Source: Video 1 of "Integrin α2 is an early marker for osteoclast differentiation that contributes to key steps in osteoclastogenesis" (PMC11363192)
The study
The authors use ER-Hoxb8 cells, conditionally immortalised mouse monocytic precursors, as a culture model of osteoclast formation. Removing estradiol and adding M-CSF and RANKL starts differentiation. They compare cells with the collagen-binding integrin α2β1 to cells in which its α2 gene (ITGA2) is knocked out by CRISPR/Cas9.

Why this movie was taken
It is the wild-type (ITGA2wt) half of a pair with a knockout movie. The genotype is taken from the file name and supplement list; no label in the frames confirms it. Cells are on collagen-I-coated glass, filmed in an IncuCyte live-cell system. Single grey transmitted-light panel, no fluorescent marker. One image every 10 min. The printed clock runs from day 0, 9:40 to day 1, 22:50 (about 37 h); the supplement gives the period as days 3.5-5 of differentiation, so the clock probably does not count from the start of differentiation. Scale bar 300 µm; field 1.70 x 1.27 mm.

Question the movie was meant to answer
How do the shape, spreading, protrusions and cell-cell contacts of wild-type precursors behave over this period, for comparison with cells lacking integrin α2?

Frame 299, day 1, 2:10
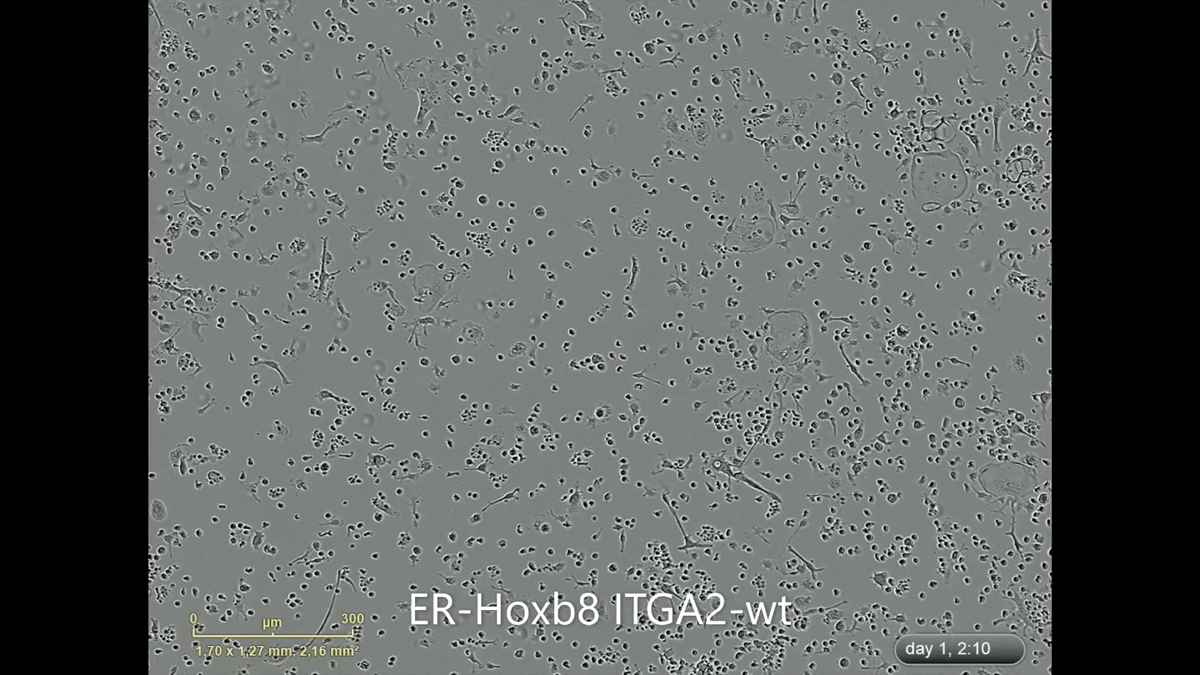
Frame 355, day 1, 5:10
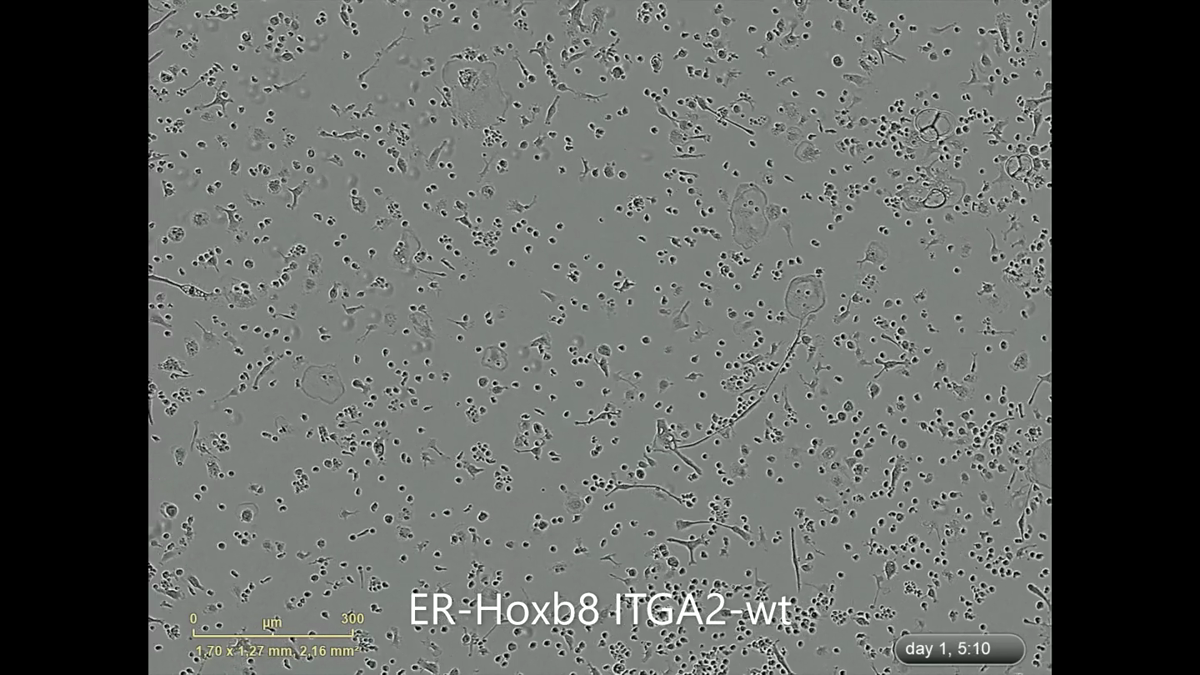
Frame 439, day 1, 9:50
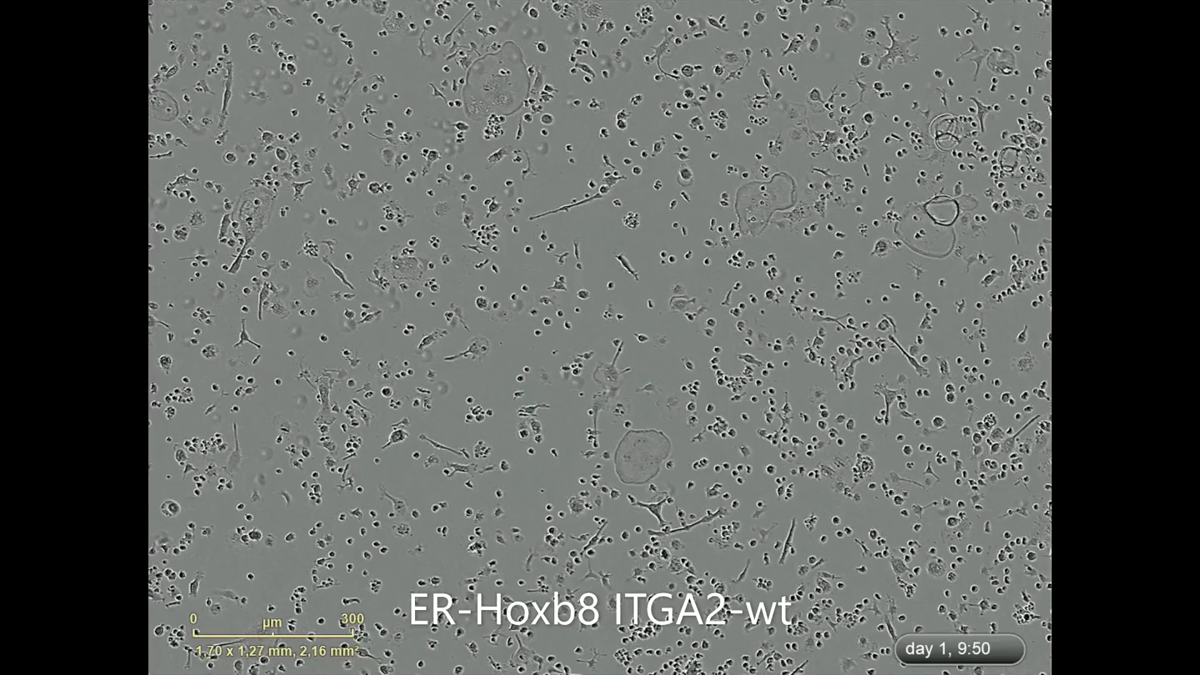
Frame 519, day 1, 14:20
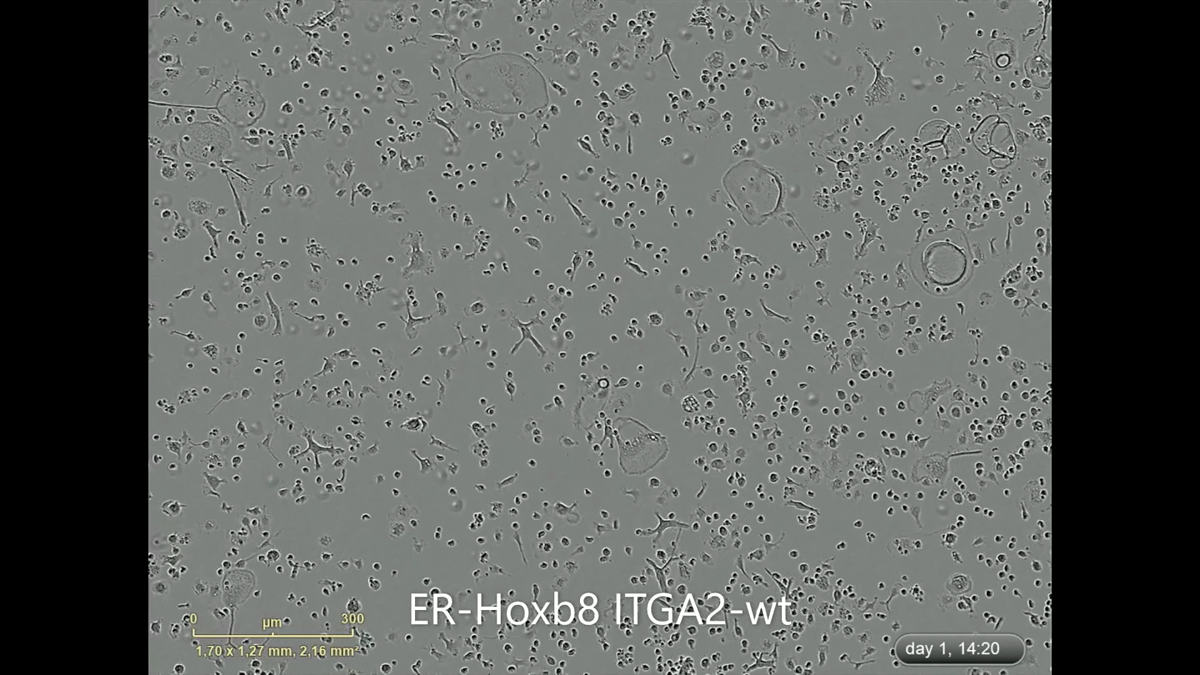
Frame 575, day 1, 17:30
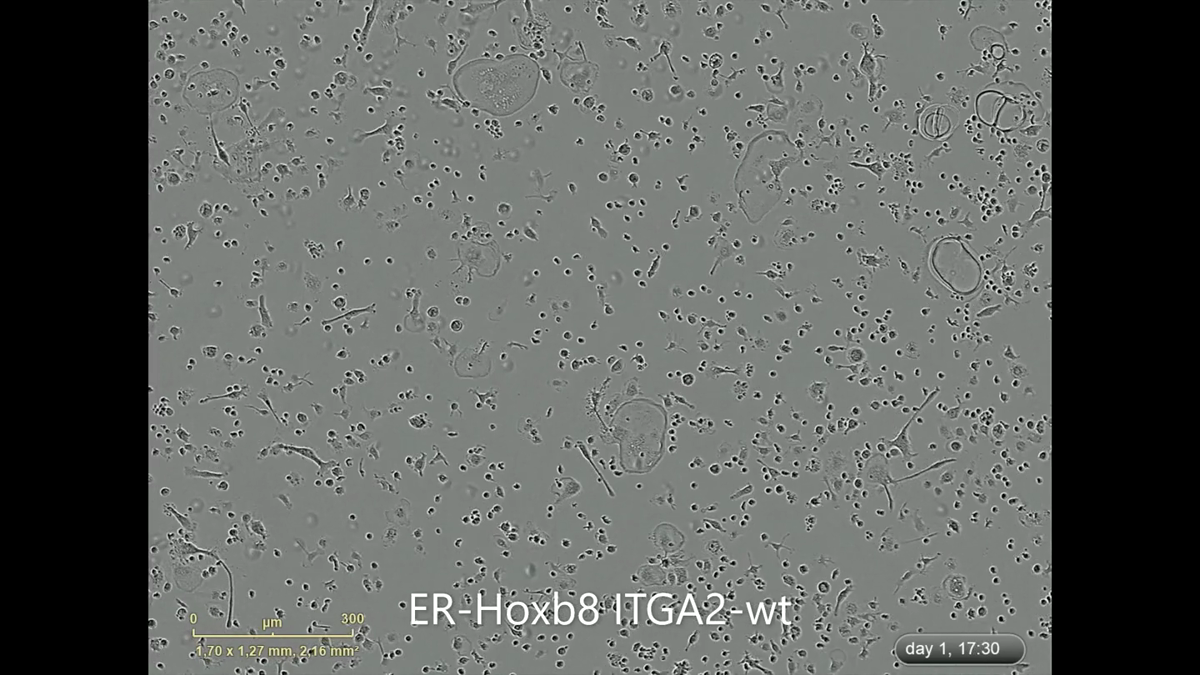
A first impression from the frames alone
A circle of up to about 105 µm enlarges, folds in, shrinks and enlarges again within a living, moving cell. Seen: the outlined oval grows from about 35 x 15 µm near day 1, 2:10 to about 85 µm at 14:20, becomes lobed, reaches about 105 µm near 20:00, folds inward at 20:20-20:40, is replaced by a circle about 70 µm across and enlarges to about 80 µm, while the cell keeps re-spreading. Established: macropinocytosis and endolysosomal swelling can make large vacuoles, often in stressed cells. Inference: the cyclic size suggests a filling and emptying compartment. An alternative the notes did not raise is that the circle is not a vacuole but a cell-free window through a ring-shaped cell, or a dome of fluid under the cell; both would show a sharp closed outline in transmitted light and could open and close.

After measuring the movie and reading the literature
Giant circle in osteoclast-like cell collapses, regrows
In one living osteoclast-like cell, an outlined circle swelled over about 18 hours to a tenth of a millimetre, suddenly wrinkled and lost about half its area within roughly 1.5 hours, then smoothed out and partly regrew while the cell kept moving; whether it is a fluid-filled compartment was not tested.

The decisive tests, confocal stacks with a fluid tracer and membrane dye, do not exist for this movie. What follows separates the seen shape change from its untested cause.

Seen. Osteoclasts form by fusion of small precursors into broad flat cells. In the wild-type movie one such cell near the right edge carries a sharply outlined circle, which I traced at every distinct time point. It grows from 22 um equivalent diameter at day 1, 2:10 to 75 um at 14:20, becomes lobed, and reaches 101-102 um at about 20:00. Its filtered area then falls from 7,803 to 3,527 um2 in about 1.6 h and recovers to about 4,700 um2. The centre never jumps more than 0.84 of the radius, so it is one object. The reader's observation stands, but as one collapse with partial regrowth; three smaller dips are within tracing error.

The collapse has an order. At 615-617 the rim is smooth and the interior blank. By 621 the rim is beaded and the interior folded, with a small oval, though the diameter has hardly changed. Then the outline shrinks; by 657 it is smooth again.

Inferred. A taut wall lost tension, perhaps by venting. Offset outer contours and tilted partitions in neighbouring circles suggest a body with height. Small cells were detected inside once, against about 185 expected at field density, but these counts are not independent and do not tell a vacuole from a dome. I favour a closed compartment at about 70%, more likely a vacuole than a blister. A cell-free window remains at about 25%: electron microscopy shows raised rims around flat floors, and the interior before collapse looks as blank as bare background.

How general. Circles are common: at least four other wild-type cells and at least five knockout cells have them, so they are not genotype-specific. The collapse was seen in one cell only; six other circles, viewed at coarser intervals, showed no clear equivalent.

In print. The paper's figures contain static examples (Figs 1A, 3A, 3D), and it calls some smaller rings lacunae, but passages read never mention growth or collapse. The nearest paper opened describes giant unilocular vacuoles in detached epithelial cells; pressure-driven collapse and vacuole rupture are also known. What remains new is a single roughly 100 um collapse and partial regrowth in an untreated osteoclast-like cell that stays spread to the end of filming.

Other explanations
Cell-free window through a ring-shaped cell, about 0.25. For: flat SEM floors; blank interior; arcs and oval at 619-639 could be a thin lamella spreading into the window and leaving a gap. Against: offset outer contours, tilted partitions, 1 detection against about 185 expected.
Blister or sealed lacuna under the cell, about 0.20 (inside the 0.70). For: the authors identify integrin alpha2 rings as resorption lacunae (Fig 1C, E). Against: their stained ring is only about 20-30 um across, and no actin image of a 100 um circle was found.
Thick rim, focus artefact or substitution, about 0.05 together. Against: narrow dark rim flanked by bright bands on both sides, neighbours stay in focus during the collapse, continuous track.
Dying cell: not supported by the end of filming, since the margin stays spread and the circle re-enlarges; survival beyond about 3 h is unknown.

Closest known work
Nearest opened: PMC11542918, giant unilocular vacuole in matrix-detached mammary epithelial cells after actin disruption. Same: vacuoles enlarge into one giant vacuole in a live cell. Differs: suspension, drug treatment, epithelial; the passages read do not describe collapse and regrowth.
PMC9944300 (opened): model of giant vacuoles in Schlemm's canal endothelium as inverse blebs, growing under imposed pressure and deflating in minutes when it is removed. Same: inflation and collapse. Differs: imposed pressure, cells of about 10 um radius.
PMC6023832 (opened): pancreatic acinar endocytic vacuoles (up to 12 um) that rupture or exocytose; rupture mostly followed by death. Same: abrupt emptying. Differs: far smaller, stimulated cells, no regrowth in passages read.
Not opened (abstract only): PMC10803372, reversible endolysosomal vacuolation under PIKfyve inhibition; PMC5490010, transcellular tunnels, model for the window rival; PMC5482982, osteoclast resorption and migration time-lapse on bone.
Left as new: in an untreated osteoclast-like culture, one roughly 100 um circle that collapses and partly regrows in a cell still spread. Ten title-and-abstract searches found no osteoclast report of this; that is weak evidence of absence.

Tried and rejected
First crops were misplaced and showed neighbouring septated circles, later used as comparison. Three smaller area dips as cycles: rejected, the trace can switch between contours. Interior SD as collapse marker: downgraded. Y-shaped partitions as proof of vacuoles: not decisive, strands between windows under tension would look alike. Small-cell exclusion as strong evidence against a window: downgraded. Genotype effect: rejected, circles occur in both movies. Whole-cell area not measured, margin too faint. One search was refused at the limit.

